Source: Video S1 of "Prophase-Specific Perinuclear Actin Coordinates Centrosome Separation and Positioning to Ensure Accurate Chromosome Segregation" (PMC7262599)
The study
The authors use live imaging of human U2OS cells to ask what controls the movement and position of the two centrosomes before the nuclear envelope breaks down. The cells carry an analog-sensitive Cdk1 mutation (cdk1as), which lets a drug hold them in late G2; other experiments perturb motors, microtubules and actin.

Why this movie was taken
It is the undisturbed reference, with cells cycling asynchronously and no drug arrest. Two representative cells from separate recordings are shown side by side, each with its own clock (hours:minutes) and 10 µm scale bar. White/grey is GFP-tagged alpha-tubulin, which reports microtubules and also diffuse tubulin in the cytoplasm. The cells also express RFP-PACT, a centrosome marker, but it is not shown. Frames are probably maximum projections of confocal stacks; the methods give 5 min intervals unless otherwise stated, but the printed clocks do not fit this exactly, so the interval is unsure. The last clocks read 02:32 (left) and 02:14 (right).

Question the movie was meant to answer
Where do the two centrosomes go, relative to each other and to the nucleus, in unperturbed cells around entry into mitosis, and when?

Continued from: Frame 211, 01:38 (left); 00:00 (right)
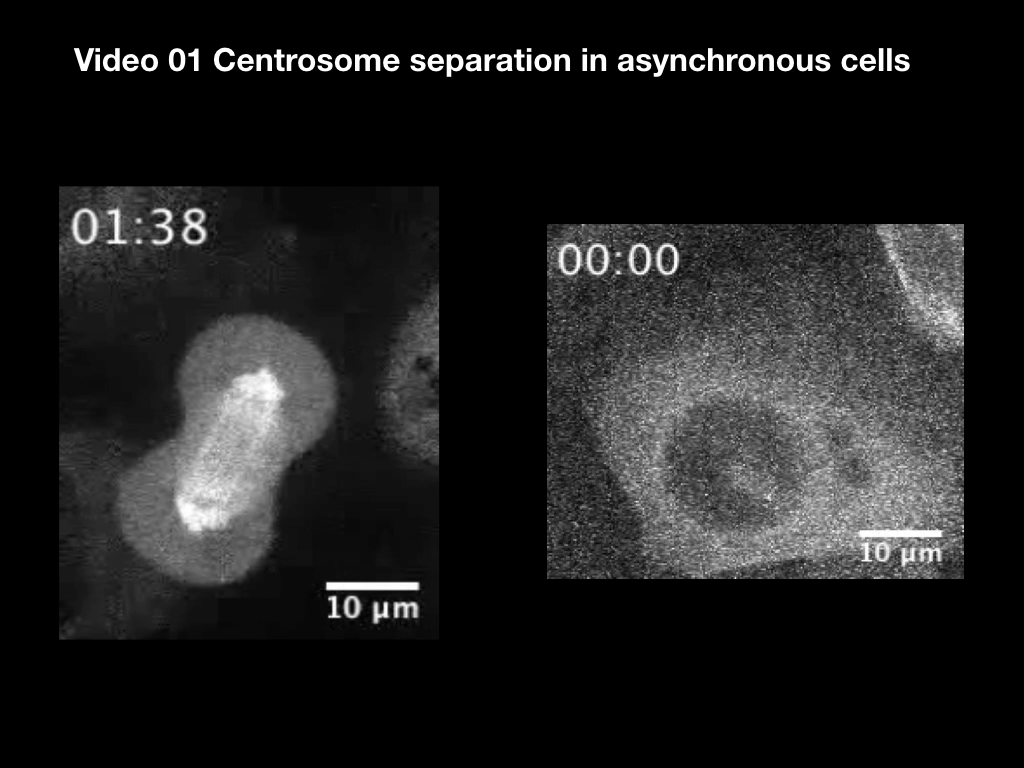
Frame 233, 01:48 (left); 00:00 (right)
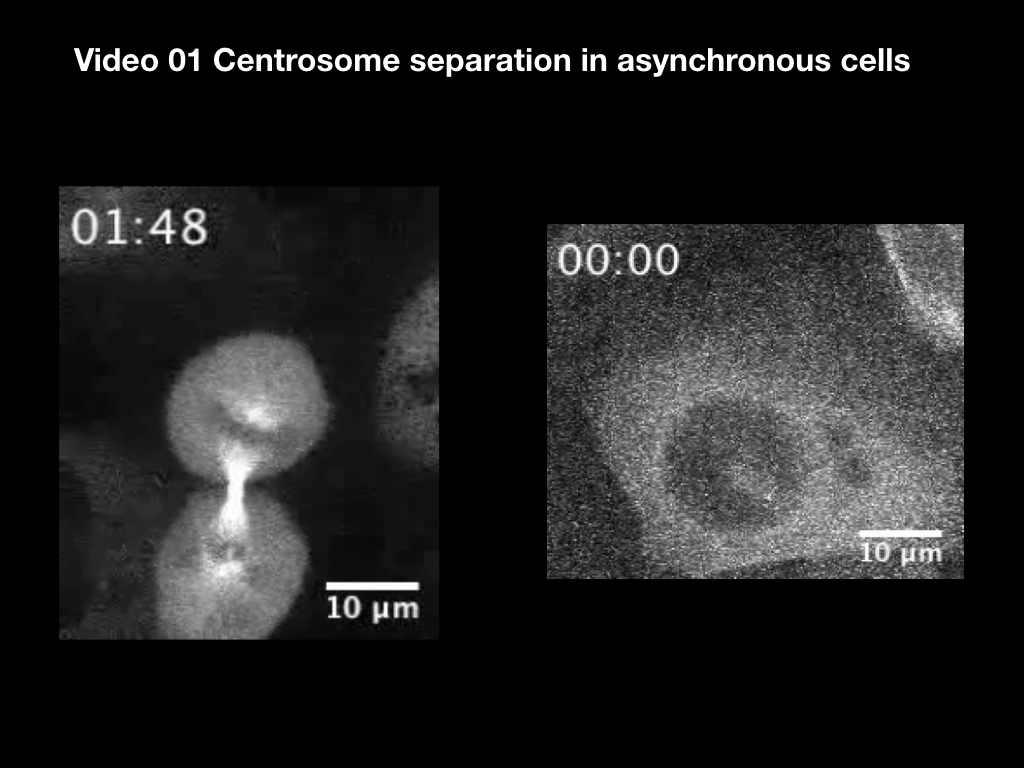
The left cell completes most of its furrow ingression and packs its central spindle into an intercellular bridge. The furrow closes from about 12 to 4-5 µm by 01:40, then more slowly to roughly 2 µm by 01:48. Slowing is expected as the actomyosin ring meets the midzone bundle, where PRC1 and centralspindlin are known to crosslink antiparallel microtubules. Tubulin still runs through the bridge, so there is no sign of abscission.

Each daughter inherits one polar aster. The asters stay about 16-17 µm apart, so spindle elongation is nearly over, and they dim while the bridge stays bright, as expected when falling Cdk1 and Plk1 activity reduces centrosomal nucleation. Tubulin-poor patches between aster and bridge are probably chromatin masses in early telophase, though they are unlabelled.

The upper daughter briefly extends a small bleb on its flank at about 01:46, probably relieving contractile pressure. The right clock stays at 00:00.

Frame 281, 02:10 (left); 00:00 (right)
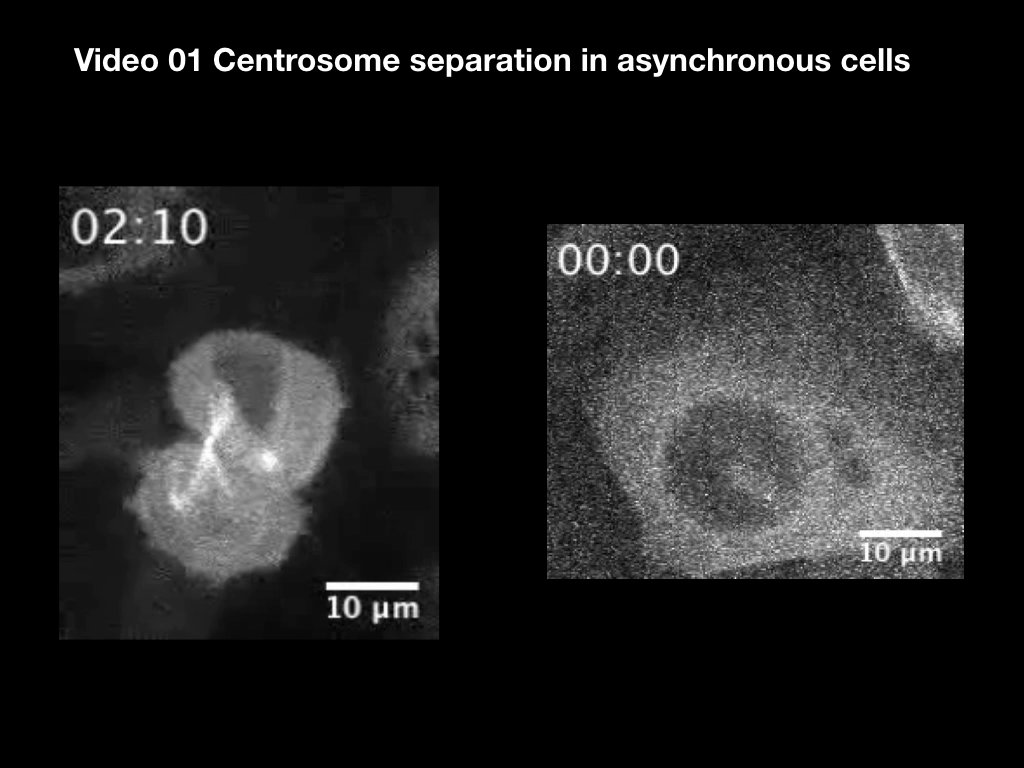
Each daughter of the left cell is returning to an interphase layout while still joined by the bridge. The upper daughter rebuilds a nucleus: a faint tubulin-poor plate at 01:54 becomes a sharply bounded wedge by 02:06-02:10, about 35 min after anaphase onset. The envelope has therefore probably sealed, with resumed import enlarging the nucleus while tubulin is kept out. The lower nucleus is not clearly readable.

The upper centrosome leaves its polar position, moving from about 8 to 4 µm from the bridge by 01:58, then stays beside the bridge, at the nucleus's narrow end. Similar migrations occur in other telophase cells, perhaps through dynein and remaining microtubule pulling. The lower aster disperses, then a weaker focus lies at the end of a bridge bundle, so the asters now project only about 10-11 µm apart.

The daughters press together, and the lower one grows a ragged edge, suggesting early respreading. Microtubules still span the bridge, so no abscission is visible. The right clock stays at 00:00.

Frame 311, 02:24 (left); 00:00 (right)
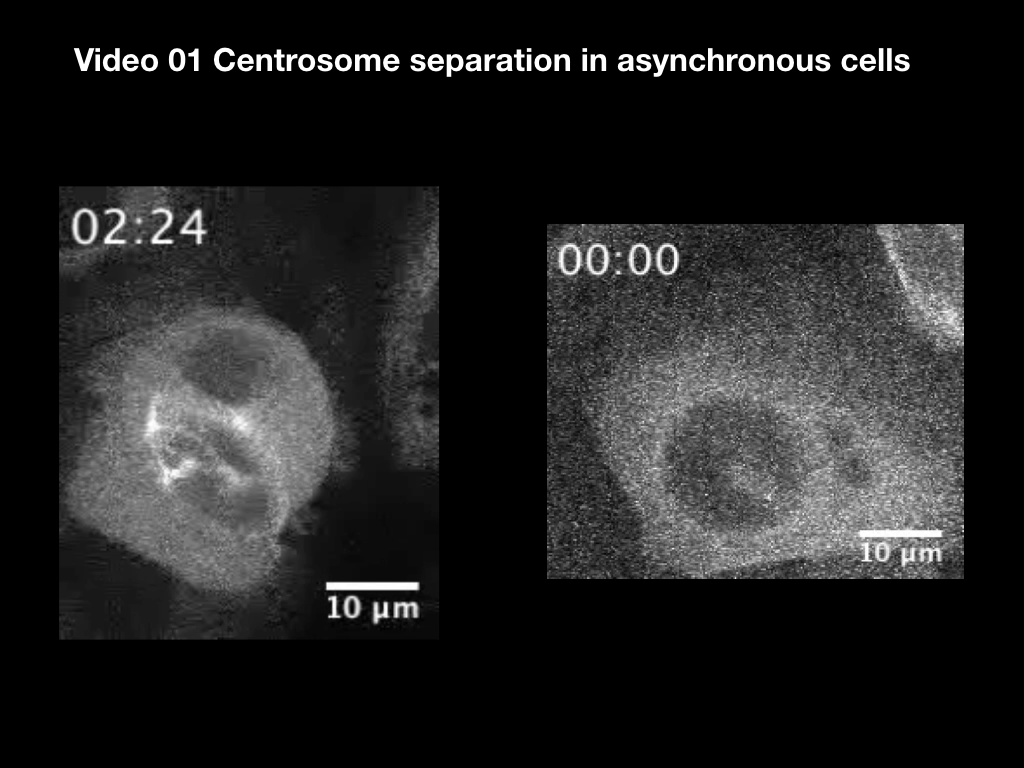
The left cell's daughters re-adhere and spread, reversing mitotic rounding while both keep rebuilding interphase nuclei. Spreading starts abruptly after 02:14: their combined outline grows from about 23 × 27 µm to roughly 30 × 31 µm by 02:24, most visibly in the lower daughter, and the margins become thin and faint. Falling Cdk1 activity probably permits renewed integrin adhesion and Rac/Arp2/3-driven protrusion, though neither is labelled.

The upper nucleus relaxes from a wedge to an oval by 02:18, consistent with import-driven expansion and flattening. A tubulin-poor area emerges in the lower daughter by 02:24, probably its nucleus, which flattening may have made readable.

The asters remain about 10 µm apart, the upper one still between its nucleus and the sister cell. The bridge bundle loses its broad upper fan by 02:18 and bends. By 02:24 it looks patchier, but overlapping daughters make abscission unreadable.

The right clock stays at 00:00.

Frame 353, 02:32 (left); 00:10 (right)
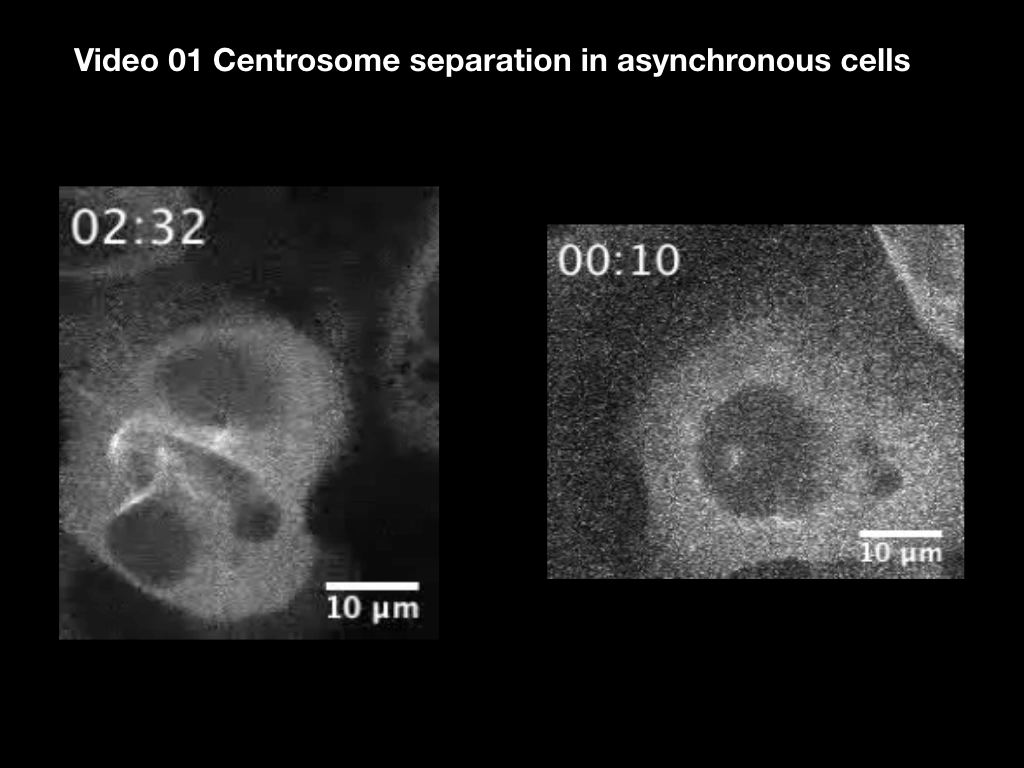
The right recording now starts, and this cell separates its centrosomes before envelope breakdown, as the left cell did: its nucleus still excludes tubulin at 00:10. The patch and spot seen at 00:00 persist from frame to frame as two weak foci that move apart, from about 5 µm at 00:02 to 8-9 µm by 00:08-00:10, roughly 0.5 µm/min. One reaches the lower nuclear margin while the other still projects onto the nucleus. Both are faint, but their persistence makes a centrosome pair the likely identity. The nucleus narrows from about 18 to 16 µm and the cell margin draws inward, which fits early mitotic retraction.

The left recording ends at 02:32 with both daughters spread and in interphase-like form. The upper nucleus widens from about 10 to 13 µm, consistent with flattening and import. The lower nucleus rounds up at about 9 µm and shifts some 6 µm from the bridge region, while the smaller tubulin-free body beside it stays put, so it is probably a vacuole; the tubulin-poor area noted at 02:24 likely included both. Microtubules now run as longer bundles along the nuclei, as interphase arrays regrow. Abscission stays unreadable.

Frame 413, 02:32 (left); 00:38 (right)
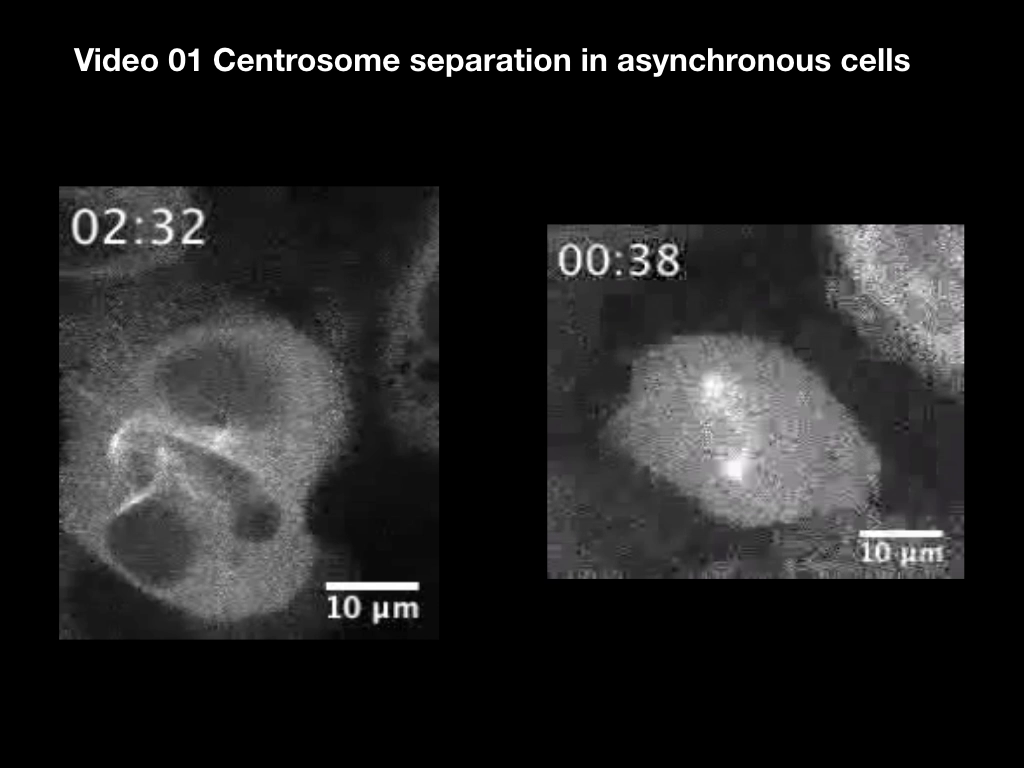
The right cell finishes separating its centrosomes and breaks down its nuclear envelope between 00:32 and 00:34. The two foci brighten into clear asters, which supports the pair's identity and suggests centrosome maturation. The second one leaves the nuclear face for the margin at about 00:14, beside a notch in the nucleus. Their projected distance dips to 7-8 µm at 00:14-00:16, then grows to 11 µm by 00:24, about 14 µm at 00:32 and 15 µm at 00:34.

The centrosomes follow the nuclear margin but remain on adjacent flanks, only about a quarter-turn apart at 00:32. Unlike the left pair, they are not opposite one another just before breakdown. Eg5 and envelope- or cortex-bound dynein could drive this. The nucleus pales at 00:26-00:28 but excludes tubulin clearly again at 00:30, so that paling was probably focus rather than leakage.

By 00:34 the exclusion is lost and a microtubule bundle curves between the asters through the former nuclear space. It is stronger at 00:36, and by 00:38 the asters have closed to about 10 µm on an axis turned by nearly 50° since 00:28. Inward minus-end forces probably draw them together, as in the left cell, although tilt could contribute. The cell margin retracts strongly as rounding advances. The left recording has ended at 02:32.

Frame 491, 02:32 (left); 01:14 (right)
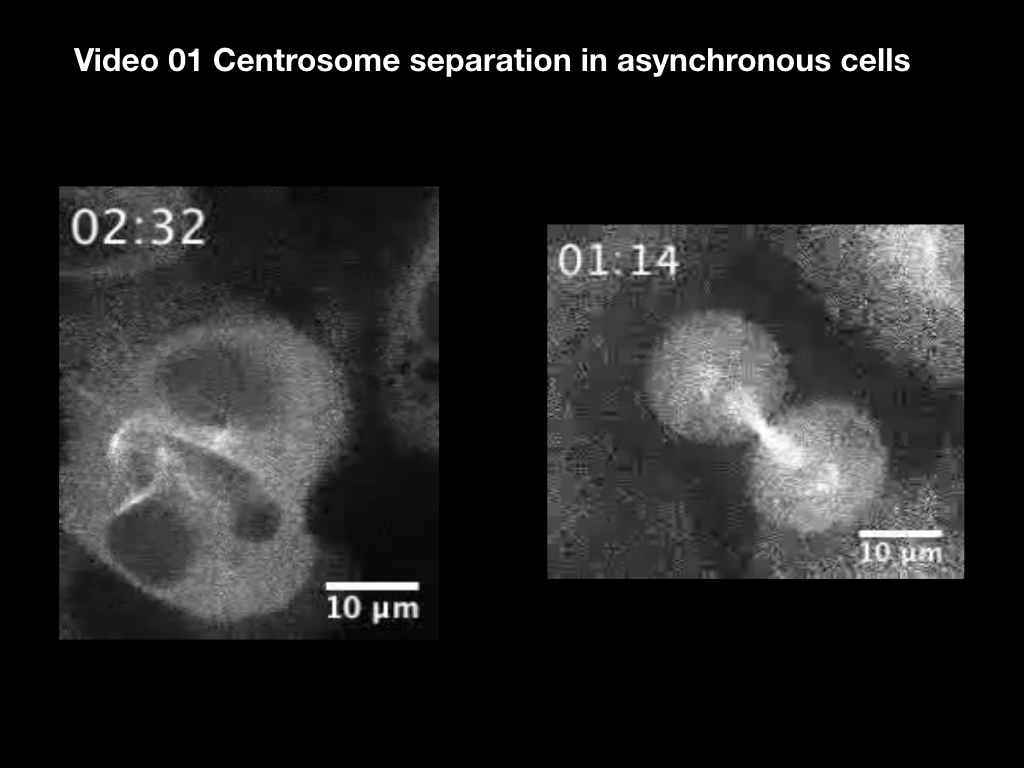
The right cell passes from spindle assembly to late cytokinesis faster than the left one did. Its asters first close further, to about 8-9 µm at 00:40, as microtubules fill the gap between them; from 15 µm at breakdown this is proportionally as large a contraction as the left cell's, so inward forces probably dominate early spindle assembly in both. They then become the poles of a dense 12 µm spindle by 00:42, probably through chromosome-driven (RanGTP, augmin) as well as centrosomal nucleation. Opposite placement before breakdown was therefore not required for bipolarity here; poles can align with the chromosomes afterwards.

The spindle lengthens to about 14-15 µm by 00:50-00:56 while its axis turns some 30° and the cell rounds to about 22 µm, perhaps under cortical dynein pulling. At 01:02 it spans about 17 µm, and by 01:04 tubulin has gathered into two polar masses as the cell elongates, so anaphase has begun, roughly 25-30 min after breakdown against 50 min on the left. This suggests earlier checkpoint release. By 01:08 the polar arrays span about 20 µm end to end and a furrow has narrowed to about 3 µm.

By 01:14 the polar asters dim and project slightly closer, while the compacted midzone remains bright in the bridge; abscission has not occurred.

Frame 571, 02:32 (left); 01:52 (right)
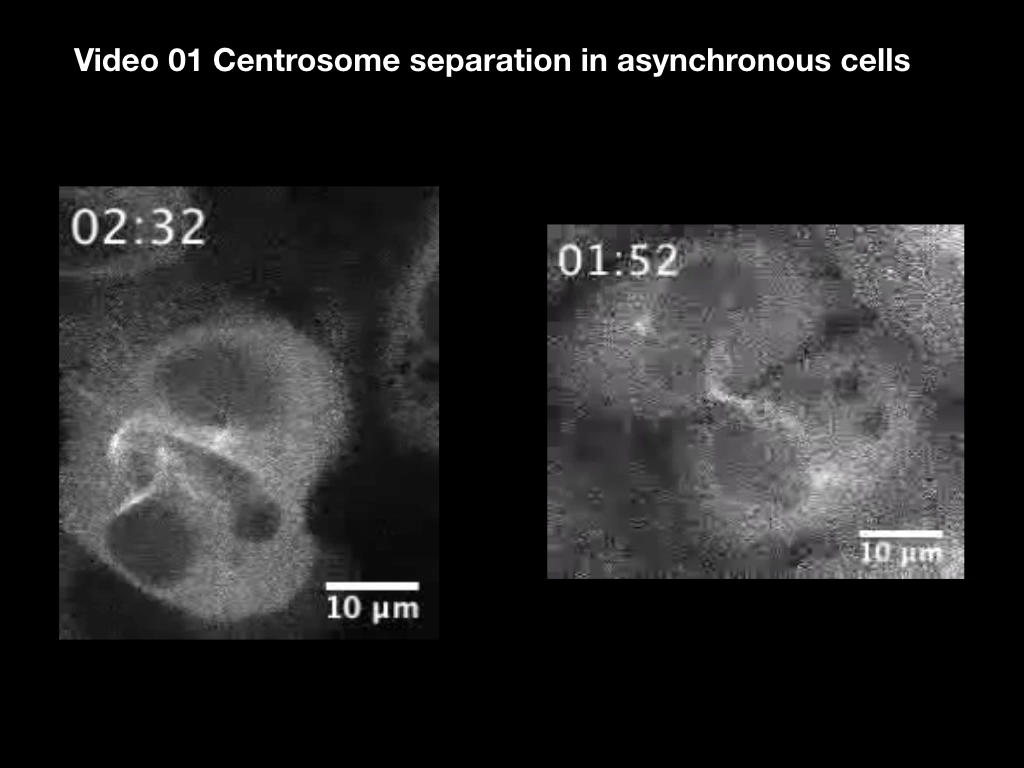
The right cell's daughters spread and rebuild interphase nuclei while the bridge still joins them. Spreading starts early: they are round at 01:14, angular by 01:20 and broad, faint sheets by 01:52, whereas the left daughters waited about 40 min after anaphase onset. Integrin adhesion and Rac-driven protrusion probably return as Cdk1 activity falls.

Tubulin-poor areas emerge gradually, and by 01:52 a nucleus about 10 µm wide is readable in each daughter, consistent with resealed envelopes and resumed import. Two smaller tubulin-free bodies sharpen in the lower daughter from about 01:28-01:32. The mother carried two similar bodies beside her nucleus before mitosis, so these are more likely inherited vacuoles than micronuclei made by this division.

The centrosomal foci move from about 18 to 28 µm apart as the daughters spread. Each remains beside its nucleus, roughly 10 µm or more from the bridge, so the bridge-ward migration of the left cell's upper centrosome is not a fixed step. In other cell lines, too, movement to the bridge is occasional and cell-line dependent (PMC2893098).

The midzone bundle thins by 01:26, then bends and dims, partly perhaps through loss of focus. Tubulin still crosses between the daughters, so abscission is not evident.

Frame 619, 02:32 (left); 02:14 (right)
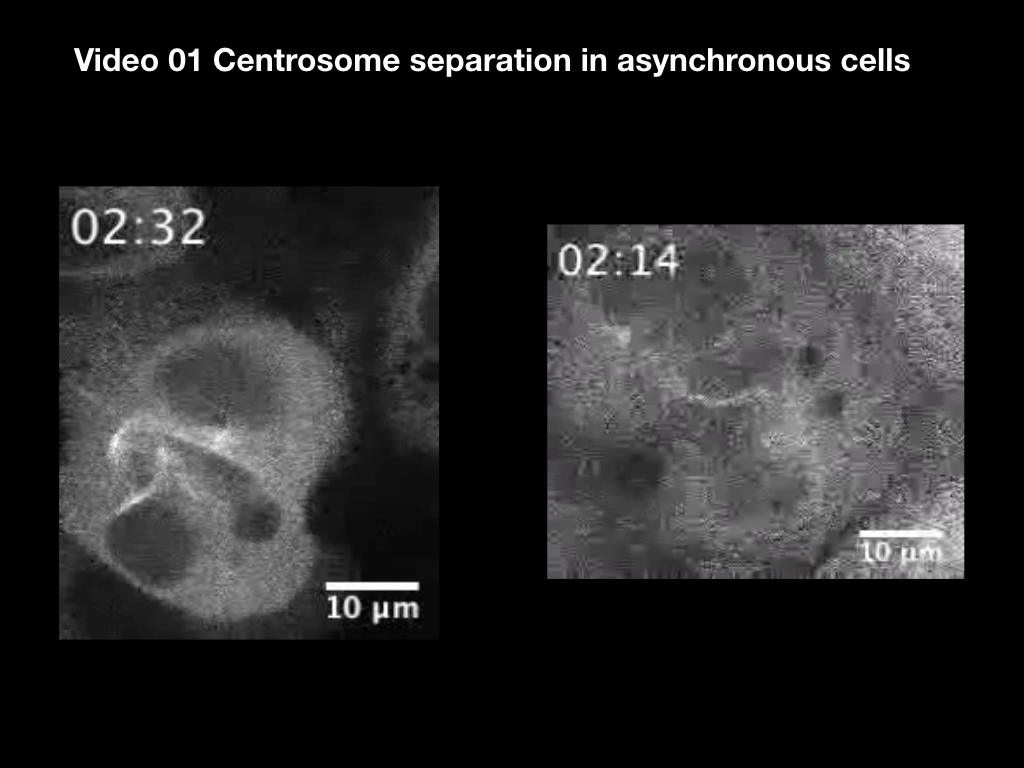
The right cell's daughters continue spreading into interphase form while a thinning bridge still links them. The cleft between them fills by 02:02, and their margins become faint as they flatten. Both nuclei still exclude tubulin, and the upper one looks somewhat wider, consistent with continued import and flattening.

The upper centrosomal focus stays beside its nucleus. The lower one weakens into a diffuse patch and shifts about 5 µm, mostly after 01:58, so the foci project about 24-25 µm apart, down from 28 µm. The two tubulin-free bodies in that daughter shift by a similar 5-6 µm in roughly the same direction, so the daughter's cytoplasm is probably moving or reshaping as a whole. The shift does not show that the centrosome migrates to the bridge. Its fading fits a centrosome that nucleates fewer microtubules in early G1, though focus could contribute.

The kinked bridge bundle becomes a thin, wavy strand by 02:14, probably through microtubule loss and stretching. It shows no clear gap, so abscission is not visible.

Across both cells, most separation preceded envelope breakdown, but only the left pair was clearly opposite by then.

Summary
Two centrosomes organise microtubules that move them around the nucleus before envelope breakdown, then become spindle poles. Eg5, dynein and actin probably supply the forces, but only tubulin is shown.

In the left cell, one focus at 00:00 resolves into a pair about 3 µm apart by 00:08 and about 13 µm apart by 00:26. The pair then realigns across the folded nucleus, and the nucleus stops excluding tubulin between 00:40 and 00:42. The asters draw in to 6-7 µm, form a 12 µm bipolar spindle by 00:52, and enter anaphase between 01:32 and 01:34. Furrowing is clear at 01:38, and the daughters respread after 02:14.

In the right cell, a faint pair about 5 µm apart at 00:02 is 8-9 µm apart by 00:10 and about 14 µm by 00:32. Breakdown falls between 00:32 and 00:34. The asters close from 15 to 8-9 µm by 00:40, a dense spindle is present by 00:42, anaphase starts around 01:02, and the furrow is deep by 01:08. Its daughters spread while a thin bridge persists at 02:14.

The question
The movie answers partly. Both cells do most of their centrosome separation before envelope breakdown, with the centrosomes staying close to the nucleus. In the left cell (00:08-00:26), separation ends at least 14 min before breakdown. The centrosomes then face each other across the nucleus (00:32-00:40), apparently across its shorter dimension. In the right cell, separation comes in two steps (00:02-00:10 and about 00:18-00:34) and continues right up to breakdown, with the centrosomes only about a quarter-turn apart at 00:32. Full opposition is therefore reached in one cell only, yet both build bipolar spindles. Other work also finds that U2OS centrosomes separate but often miss the shortest nuclear axis at breakdown (PMC10791920). Two cells, projected distances, uncertain intervals, an abrupt step on the left at 00:26-00:28 and the noisy right recording limit generality. Tubulin alone cannot show which forces act.

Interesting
1. A microtubule bundle runs through the left nucleus's cleft, from the first frame's tract to the bundle spanning it just before breakdown. The cleft may guide the asters, or dynein may deepen it. The association is fairly clear, its cause is not. Imaging lamin, RFP-PACT and tubulin in 3D, with nuclear-envelope dynein recruitment (BicD2 or Nup133) depleted, would test this.

2. Both pairs contract by a little over 40% within about 6 min of breakdown (left about 12 to 6-7 µm, right 15 to 8-9 µm) before the spindle extends. Inward minus-end motors, loss of the nucleus as a spacer, or contraction of a perinuclear actomyosin network, known to follow breakdown in other human cells (PMC13258745), could cause it. Confidence is good that it happens in projection, low for the cause. RFP-PACT tracking in 3D with HSET, dynein or myosin II inhibited would test it. The contraction does not explain why anaphase follows breakdown by about 50 min on the left but 25-30 min on the right, where the pair was less opposed; two cells cannot separate cause from chance.

3. The left upper centrosome moves to the bridge by 01:58, whereas neither right daughter shows a clear migration; the late shift of one right focus is matched by other bodies in its cytoplasm. Bridge-ward movement is therefore probably optional, as reported in other lines (PMC2893098). Confidence is moderate on the left. Tracking RFP-PACT with an abscission marker such as CHMP4B, then ablating one centrosome, would test whether it matters for abscission.

